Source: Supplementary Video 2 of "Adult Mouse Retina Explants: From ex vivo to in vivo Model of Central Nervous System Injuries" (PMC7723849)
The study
The authors culture pieces of adult mouse retina on poly-L-lysine and laminin, so that retinal ganglion cells extend axons onto the glass, and use the cultures to study injury and regrowth of mature central nervous system axons.

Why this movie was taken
It is the example of a standard-power laser cut of a single axon; a separate movie shows a stronger cut. Live imaging and ablation used cultures in which PTEN had been deleted (some also carrying Thy1-YFP; which applies here is not stated), after about 2 weeks in culture. Single panel, transmitted light (DIC), no fluorescent marker. The arrow labelled "soma" points left, so the cell-body (proximal) side is left and the distal side right. The pulsed laser was generally aimed 100 to 200 µm from the growth cone; the moment of the cut is not marked on the two frames seen. Imaging was 1 frame per 2 s; the printed clock (read as min:s) runs from 00:00 to 08:20. Scale bar 10 µm.

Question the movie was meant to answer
How do the axon parts on either side of a standard laser cut behave in the minutes after it?

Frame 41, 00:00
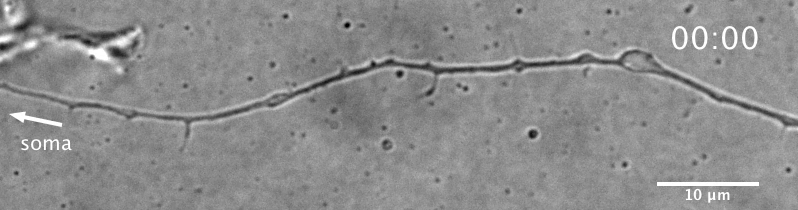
A retinal ganglion cell in an explant of adult mouse retina has sent this axon out over laminin, and here it is still one unbroken process from the soma side to the distal side, with no gap or retraction bulb, so nothing suggests that the cut has happened yet. Both the soma and the growth cone lie out of view. In such axons, microtubules and neurofilaments run lengthwise beneath a membrane-associated actin-spectrin skeleton, and motors carry organelles and proteins along the microtubules in both directions. PTEN loss is known to release PI3K-mTOR signalling and raise growth capacity.

The axon looks healthy: the shaft is smooth and thin, with small varicosities that probably hold organelles, and a few side processes 2 to 3 µm long, probably filopodia or nascent branches, project from it. One distal swelling, 3 to 4 µm long, has a pale interior edged by dark strands; it could be a fluid-filled varicosity or a place where the axon splits and rejoins, and it predates any visible injury.

The laser will open the membrane and sever the cytoskeleton. The test is how each side then handles calcium entry, lost tension and resealing: the proximal part keeps its soma's supply, while the distal part loses it.

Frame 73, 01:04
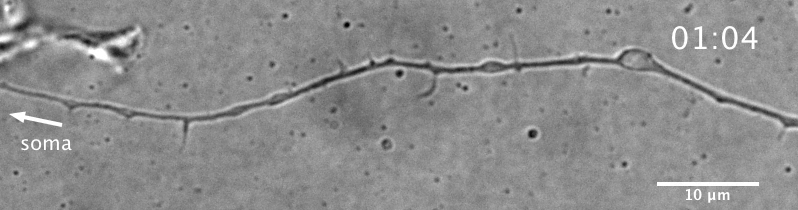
The axon is still intact and working: it stays continuous from the soma side to the distal side, with no gap, recoil or terminal bulb, so the cut has not visibly happened yet. This minute therefore serves as the uninjured baseline.

The clearest activity is in a small varicosity just proximal to the large swelling. It hardly moves for about 45 s, then travels roughly 8 µm toward the soma in 12 s. It goes in bursts: about 4 µm within one 2 s interval (00:46 to 00:48), a pause at the base of a filopodium-like process, then another 2 µm in 2 s, ending as a spindle. Bursts of 1 to 2 µm/s suit dynein, since retrograde endosomes in sensory axons average about 1.9 µm/s (PMC4674899). A travelling pocket of fluid or membrane is also possible, since no organelle is labelled. A paler swelling farther toward the soma flattens while a faint bulge appears about 4 µm nearer the soma, probably as its contents shift.

The large swelling keeps its outline, but small granules change place inside it within seconds. This favours a varicosity filled with mobile contents over a split shaft. Some fine filopodium-like processes become more distinct, suggesting modest local actin remodelling.

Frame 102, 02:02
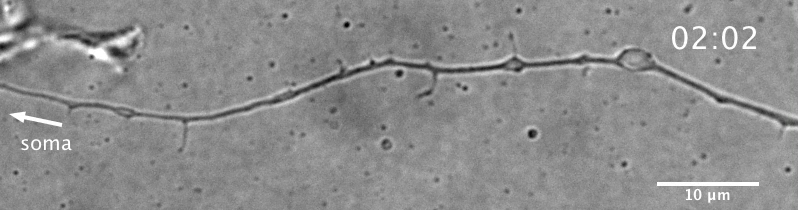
The axon remains whole, with no gap, recoil or end bulb, so by 02:02 the cut has not visibly happened and the baseline continues.

The mobile varicosity divides and then reunites. At 01:06 to 01:10 a pale part runs nearly 3 µm farther toward the soma and stalls for about 30 s near the hooked side process. The slimmer part left behind creeps distally to the base of the filopodium-like process by about 01:35. From 01:44 the pale part follows it, covering about 5 µm in 15 s at up to 0.6 µm/s, and by 02:02 the two form one rounded swelling there. Parts that move apart, pause and reverse fit several organelles carrying both dynein and kinesin, though pockets of fluid or membrane shifting along the shaft remain possible. Meeting at the filopodium's base could reflect local actin or crowding, or be coincidence.

Elsewhere the swelling that had flattened refills by about 01:28 and thins again, while a different pale swelling, about 16 µm nearer the soma, appears after moving some 2 µm distally. Material thus shifts both ways along the whole visible shaft. Granules keep stirring inside the large swelling, which holds its place.

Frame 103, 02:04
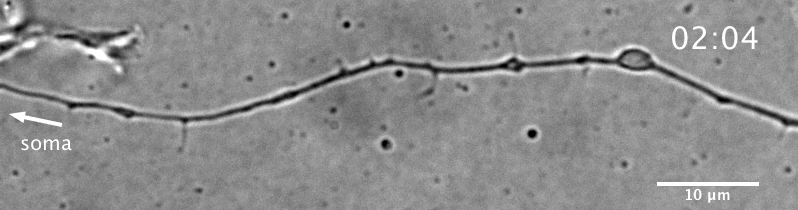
The axon shows no clear biological change in these two seconds: it is still continuous from the soma side to the distal side, with no gap, recoil or end bulb, so nothing shows that it has been cut. The shaft and its varicosities look denser, but debris on the glass changes in the same way, so this is a focus shift rather than swelling, calcium entry or cytoskeletal condensation. The fainter filopodium-like processes are likewise no evidence of retraction.

The large swelling keeps its place, its paler interior and its distinct rim at this new focus, so it is a real structure, and its earlier moving granules favour a filled varicosity. The pale proximal swelling that recently appeared now looks solid and dark through focus alone; its arrival came while focus was steady, so it was a real shift of material. The reunited varicosity rests where it stopped, at the filopodium's base.

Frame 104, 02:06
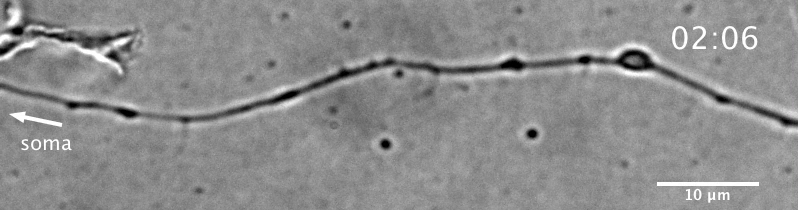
The axon shows no clear biological change over these two seconds: it stays unbroken from the soma side to the distal side. The varicosities and the large swelling keep their positions, so the shaft has not recoiled and probably still carries its tension, as expected before a cut.

The thicker rim and smaller pale core of the swelling, and the denser varicosities, are not evidence of swelling, calcium entry or condensing cytoskeleton, because small debris on the glass fades or changes at the same moment as focus drifts further. The filopodium-like processes fade for the same reason, so their loss from view is not retraction. They may lie closer to the laminin than the thicker shaft does.

The swelling keeps a closed outline and a paler centre through this larger focus change. That fits a rounded, refractile varicosity, as its moving granules already suggested, though a small split beside it is not excluded. The formerly mobile varicosity remains stalled.

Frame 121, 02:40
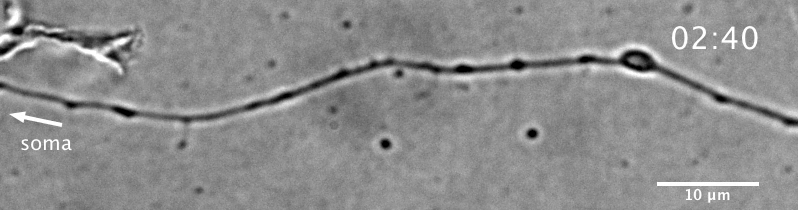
The axon is still uninterrupted, with no gap or recoil, so by 02:40 nothing shows that it has been cut, and it goes on moving material. The varicosity stalled at the filopodium's base divides again, as it did a minute earlier. It holds until about 02:22 and draws out toward the soma by 02:24. By 02:28 a compact swelling sits about 5 µm proximal to a smaller one left behind, near where the pale part stalled before, and the two then stay almost still.

The departing part covered that distance in about 4 s, or a little over 1 µm/s, within the range of the bursts seen in the first minute and typical of dynein-driven retrograde transport. Two separations of the same varicosity make several organelles more likely than one large cargo. Returning to the same stopping place could also mean that fluid or membrane shuttles between two wider or weakly held stretches of shaft.

Farther toward the soma, a side process that has been present from the start comes back into view with a thickened tip. Its base has not moved, so new outgrowth is unlikely; material may have gathered at the tip, or focus may have changed.

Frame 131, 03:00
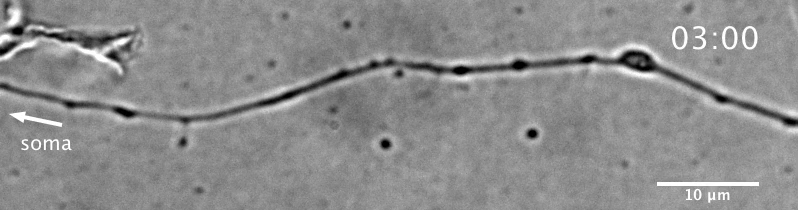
The axon is still unbroken, with no recoil or end bulb, so no cut is visible by 03:00, and the contents of the large distal swelling go on rearranging as they did in the first two minutes. Its pale core is nearly uniform at 02:44 to 02:46. Dark material then intrudes from the distal side at about 02:50, and by 02:56 to 03:00 the core is subdivided by dark strands, with a small bright spot near its distal edge. Nearby debris keeps its look, so focus drift alone is unlikely to explain this.

Such internal change again favours a varicosity filled with cytoplasm and organelles over a split shaft, whose gap would hold only medium. Probably vesicles or mitochondria are shuffling inside, or a vacuole is being remodelled. Because similar stirring came well before, it is no sign of early laser damage, and the swelling's barely changed outline and length argue against rapid osmotic swelling.

The two varicosities that separated earlier stay almost stationary, so their cargo is paused.

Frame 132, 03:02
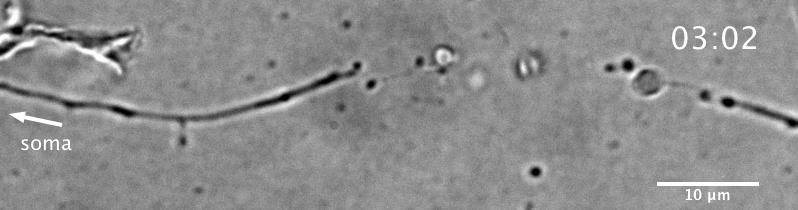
The laser has now cut the axon, and the injury disrupts a long stretch rather than a single point. Within one 2 s interval, about 35 µm of shaft becomes isolated beads, pale spheres and thin threads, probably resealed membrane fragments and remnants of membrane or cytoskeleton. A refractile mark appears on the axon's own line, about 17 µm beyond the surviving proximal shaft, and is probably where the laser struck the glass. Nearby debris is displaced by a few micrometres or lost, which suggests a mechanical burst such as a cavitation bubble; snapping under tension and very rapid beading could have widened the damage.

Both surviving shafts hold their positions: the remaining proximal side process and the varicosity at the distal edge of the damage barely move. Adhesion to laminin therefore probably limits recoil, and neither stump has a large retraction bulb.

The large swelling rounds into a paler sphere about 3 µm across, shifted slightly off the axon's path, tethered distally by a thread and flanked by beads. This strongly favours a membrane-bound varicosity over a split shaft. Sudden pearling or lost axial tension could round it, and water entry may add volume. Calcium entry and resealing are expected at both ends but are not visible here.

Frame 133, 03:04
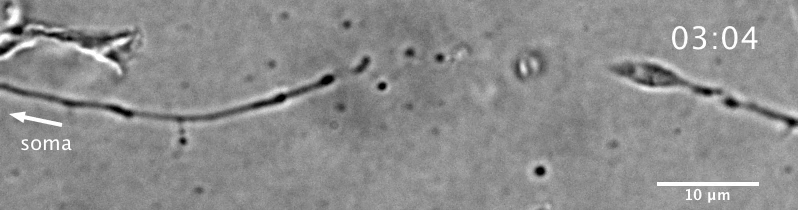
The distal stump is recovering its shape within about 2 s of the cut. Its swelling, a tethered sphere at 03:02, is now a spindle about 7 µm long and just over 2 µm wide. Dark strands cross it, it tapers into the shaft, and the two beads proximal to it have probably merged into its tip, which lies where the farther bead was. The next distal beads have lengthened and their connecting thread has thickened. About 11 µm of beaded axon has thus rejoined this stump, leaving some 25 to 27 µm between the stumps. This is too fast for cytoskeletal regrowth, but suits reversal of pearling, in which a tense membrane squeezes an axon into beads and then relaxes. Surviving cytoskeleton springing back could contribute.

Elongation on a stump with no proximal attachment makes lost axial tension a weaker explanation for the rounding. Volume looks roughly similar, so large water entry is unnecessary.

The proximal stump's last 2 to 3 µm becomes a separate-looking fragment, by pinching-off, thinning to a fine thread, or drift. The remaining shaft stays in place and ends in a compact dense bead nearly 2 µm long. In the gap, the thread and a pale sphere disappear from view, probably by rupture or by floating away.

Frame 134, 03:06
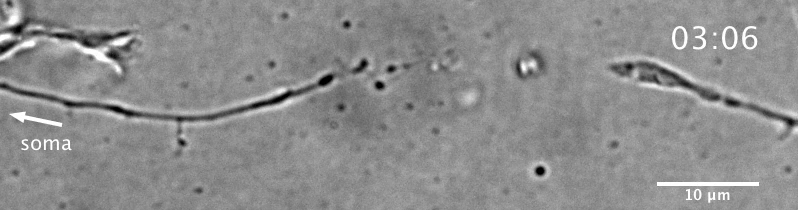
The distal stump continues to undo its beading. Its swelling, a spindle with a distinct neck at 03:04, now tapers smoothly into the shaft over roughly 9 to 10 µm, and the two beads beyond it lengthen as the constrictions between them fill in. The cut tip hardly moves, so cytoplasm and membrane are probably spreading distally along the shaft rather than the stump retracting. This supports pearling relaxing as membrane tension falls. A dark strand now runs unbroken along one edge of the swelling into the shaft, possibly a surviving microtubule and neurofilament bundle, with the remaining cytoplasm, still subdivided, to one side. Resealing at the tip may be under way but cannot be seen.

The proximal stump is also stationary and keeps its compact terminal bead, which is no wider than a pearl and not yet a retraction bulb. Its separated fragment stays just beyond it, becoming more compact. In the gap, beads shift or vanish, while a fine beaded thread becomes visible beyond that fragment. It is probably a remnant drifting into focus, since regrowth would be far slower.

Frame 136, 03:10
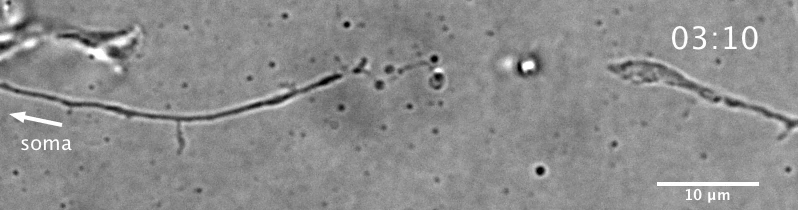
Both stumps are relaxing rather than retracting. On the proximal side, the compact terminal bead draws out into a spindle, and its tip reaches roughly 1 µm toward the detached fragment. This starts by 03:08, before focus shifts, so it is probably real. It suits relief of pearling, with cytoplasm flowing back into constricted membrane, more than actin-driven regrowth. The smoother shaft farther back, and the side process that now looks continuous, may owe more to focus.

The distal stump keeps its tip in place while its swelling becomes paler and more granular and its neck less distinct. Mixing of organelles or early cytoskeletal breakdown by calcium-activated calpain could contribute, but focus could also explain this. The strand I suggested was a surviving cytoskeletal bundle is no longer clearly continuous, which weakens that reading.

In the gap, a vesicle about 1.5 µm across lies beside a bead on the remnant thread, while a blurred sphere drifts several micrometres distally, evidently unattached. Neither stump has formed a retraction bulb, and resealing remains unseen.

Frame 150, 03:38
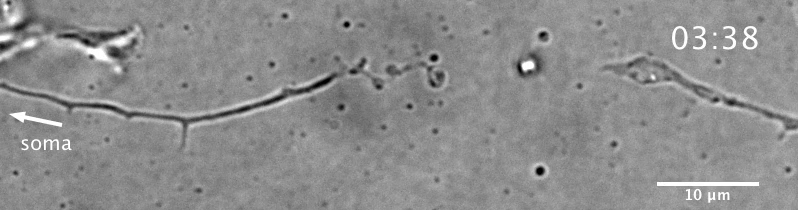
The proximal stump mostly holds its ground, but its cytoplasm begins to draw back from the cut. The dense filled end retreats about 1 µm between 03:30 and 03:34, leaving a thinner strand to the fragment beyond, without a retraction bulb. From about 03:20 the shaft also bends into a slightly deeper V, by only about 0.2 µm, at the surviving proximal side process, which straightens and keeps its length. The process probably acts as an adhesive anchor under tension, with actomyosin contraction or lost shaft volume as possible causes.

The distal stump remodels in place. Its blunt end narrows to a point reaching about 0.5 µm into the gap, while the swelling behind gathers into a shorter, angular body containing bright granules. Membrane and cytoplasm are probably redistributing; similar granules were there before the cut, so they are not by themselves a sign of vacuolation, and degeneration is not yet evident.

In the gap, fine threads more clearly join the proximal end to the beads, so the fragment that looked detached may still be tethered. A drifting sphere apparently settles on the glass by 03:28, consistent with loose membrane debris. Resealing remains unseen.

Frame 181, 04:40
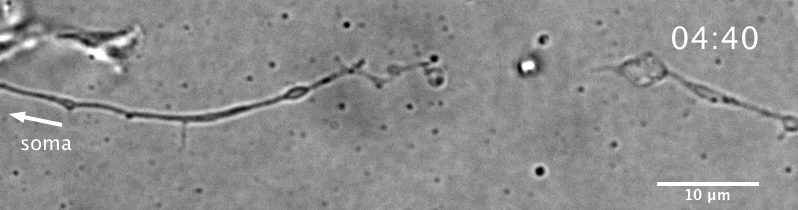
The proximal stump's cytoplasm withdraws from its damaged tip while the membrane strand stays behind. By 03:58 the dense filled end has moved another 1.5 µm or so toward the soma, leaving a thin beaded strand, and it opens into a pale-cored swelling about 2 µm long, distinct by 04:20. This shifts roughly 1.3 µm farther toward the soma by 04:30, then nearly stops. Another pale bulge farther back travels about 4 µm somaward between 03:58 and 04:40, at about 0.1 µm/s, and nears the surviving side process. Slow retrograde transport could explain this, as could local pearling or a fluid pocket displaced by contraction. The V there flattens as that stretch of shaft fills, so either the tension was transient or the bulge masks it.

The distal swelling rounds mostly by 03:58, to about 4.5 by 3 µm, and keeps its bright granules. Its tip narrows to a fine thread that reaches about 2 µm beyond the original end. Membrane tension and cytoskeletal weakening, perhaps through calcium-activated calpain, could gather cytoplasm into a bead; water entry may contribute. The shaft remains continuous distally, so fragmentation is not yet evident. Both stumps stay attached: what retracts is the proximal cytoplasm, by 2 to 3 µm, not the whole end.

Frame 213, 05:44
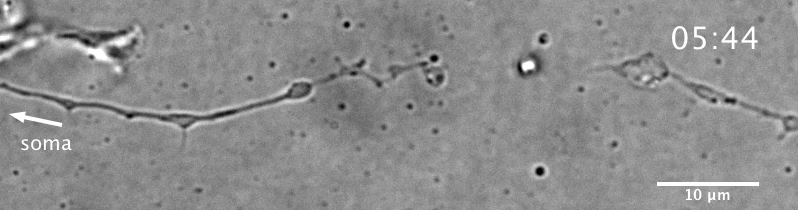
The proximal stump is now building a bulb behind its damaged end. The pale-cored swelling drifts about 1.5 µm distally by 05:22, then returns roughly 1 µm somaward by 05:44, so its earlier somaward shift was not sustained retrograde transport. Meanwhile it widens from about 1 to 1.5 µm. The segment beyond it thins by 05:02, partly refills, and is a fine thread by the end. Cytoplasm and membrane are probably withdrawing from that damaged tip and collecting where the shaft still holds together. Arriving cargo, water entry or pearling could add to it.

Farther back, the travelling bulge reaches the surviving side process at about 04:46, and a pale triangular expansion opens there at once and persists, while the shaft between it and the bulb becomes thin. Delivered cytoplasm or membrane pooling at this branch point is the simplest explanation; pull at an adhesion could help to spread it. The process itself looks fainter but keeps its length.

The distal stump stays in place, tip thread intact. Its swelling becomes more irregular and its bright granules persist, while the shaft behind remains continuous.

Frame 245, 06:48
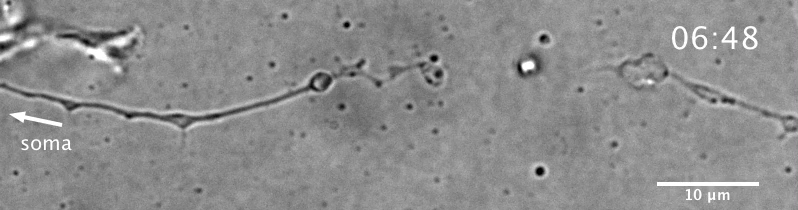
The proximal stump is consolidating a rounded end bulb, and that bulb moves toward the cut instead of retracting. It creeps about 1 µm distally by 06:16, pauses while swelling to roughly 2.6 by 1.9 µm at 06:38, then advances another 1.2 µm or so in about 10 s. By 06:48 it is a compact sphere about 2 µm across with a bright core. The beads beyond it stay put, so it slides along the thin remnant, and the shaft behind stays thin and evenly filled.

Cytoplasm pushed distally by pressure or contraction, or transported cargo, could drive this; growth-cone assembly is not evident. In laser-cut cortical axons, cytosol first leaves the tip and then flows back to form a bulb that is usually motile, though over 1 to 3 hours (PMC5779230). Rounding suggests a tense membrane closed at this end, though resealing is unproven. The bright core may be a vacuole or simply the sphere acting as a lens.

The distal stump stays anchored. Its swelling becomes smoother in outline, and its bright granules gather into one elongated bright body along one edge, so its contents are still moving. The shaft remains continuous, without fragmentation.

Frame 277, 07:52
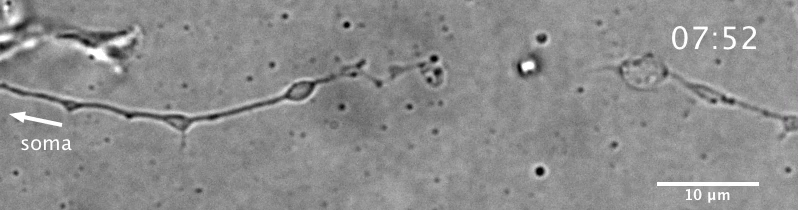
The proximal stump's end bulb gives up the ground it gained: it slides back toward the soma while the cut end stays anchored. It barely moves until about 07:10, retreats about 2 µm by 07:42 at roughly 0.06 µm/s, then creeps slightly forward. The beads beyond it hold still, and the segment it vacates becomes a thicker strand, so this is cytoplasm and membrane moving along a fixed remnant, not retraction of the whole stump.

The bulb also relaxes from a sphere into a spindle about 2.7 µm long with an even, pale interior; losing its bright core makes a stable vacuole less likely. The slow, reversible travel suits shifting pressure, membrane tension or contraction better than fast motor transport. A broader triangular expansion at the surviving side process suggests more pooling or pull there.

In the distal swelling, one bright body crosses about 2.5 µm, from the far edge to the pole facing the gap, between 06:50 and 07:30 within a nearly fixed outline, and other granules rearrange. Contents stirred at least as much before the cut, so this shows mobile cytoplasm but not a weakened cytoskeleton. The shaft is still not fragmented.

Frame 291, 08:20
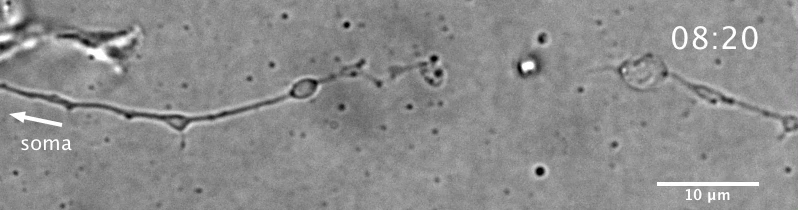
Both stumps end the movie anchored and nearly settled, with the cut unbridged. The proximal bulb advances roughly 0.8 µm toward the cut by 08:06, slips back about 0.3 µm, and rounds from a spindle into a short oval. This small, reversible shift again fits cytoplasm moving under pressure or membrane tension along a fixed remnant. The beads beyond it stay put, and no growth cone forms. The triangular expansion at the surviving side process persists.

The distal swelling becomes slightly rounder as granules rearrange inside it, and it is fuller than before the cut. Dense granules farther along that shaft, probably organelles, hardly move. Transport may have stalled there, but cargo also paused this long before the cut.

Over the five minutes after this cut, neither stump retracts as a whole: the proximal cytoplasm draws back a few micrometres and builds a mobile bulb, while the distal side swells but remains continuous. In optic nerve, fragmentation near a lesion takes hours and Wallerian fragmentation farther out one to three days, although calpain is active within five minutes (PMC5109185), so the absence of fragments does not show distal survival. Regrowth and resealing remain undemonstrated.

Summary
A retinal ganglion cell axon moves material along its shaft while adhesions hold it to laminin. Until 03:00 it is intact: a varicosity runs somaward in bursts of up to about 2 µm/s (00:46 to 00:58), divides, reunites by 02:02 and divides again by 02:28, probably as motor-driven organelles separate and meet, though shifting fluid or membrane is possible. Between 03:00 and 03:02 the laser disrupts about 35 µm of shaft, probably through a mechanical burst. By 03:04 some 11 µm of the beaded distal part has rejoined its stump, leaving a gap of about 25 µm with beads and threads on its proximal side; the ends lose much of their beading by 03:10, suggesting that membrane tension relaxes.

The proximal cytoplasm then withdraws 2 to 3 µm from its tip (03:30 to 03:58) and forms a pale-cored swelling (distinct by 04:20). It becomes a rounded bulb by 06:48, slides somaward until about 07:42, and nearly settles by 08:20. The distal swelling rounds mostly by 03:58, trails a thin tip thread and contains moving granules, as it did before the cut. Both shafts stay anchored.

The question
The movie answers this partly. After the cut (03:00 versus 03:02), both sides stay attached. The proximal side empties near its tip and builds a mobile bulb farther back (04:40 to 08:20), without whole-stump retraction or a growth cone. The distal side recovers from beading within seconds (03:02 to 03:06), then its existing swelling rounds and fills out (03:58 to 08:20), while its visible shaft remains continuous. The gap is not bridged. In the authors' strong-cut movie, the proximal shaft instead stays beaded for the five minutes after the cut, so recovery from beading may depend on dose, though each movie shows one axon. Calcium entry, resealing, transport and viability are unlabelled, and one axon cannot show what is typical or what PTEN loss contributes.

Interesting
The distal swelling changes from sphere to spindle in about 2 s (03:02 to 03:04). This could be pearling reversed as membrane tension falls; elastic cytoskeleton might contribute. The change is certain, the mechanism moderately likely. A membrane-tension probe with fast imaging, with and without microtubule stabilisation, would test it.

The proximal bulb slides back and forth along a fixed remnant (06:16 to 07:42), so bulb position may not report retraction. Motile bulbs are also known in laser-cut cortical axons (PMC5779230). I am confident of the movement, less so of pressure or contraction as its cause. Blebbistatin, dynein inhibition and membrane and cytoplasmic labels would separate the explanations.

A pale bulge travels about 5 µm somaward at about 0.1 µm/s (03:58 to 04:46), and a triangular expansion opens at the surviving side process just as it arrives, then persists to 08:20. Material displaced from the cut end may pool at this branch point. The order of events is clear, the causal link tentative: an earlier 0.2 µm bend there (from about 03:20) also fits an adhesive anchor under tension. Labelling cytoplasm and membrane, or cutting the process after axotomy, would test it.

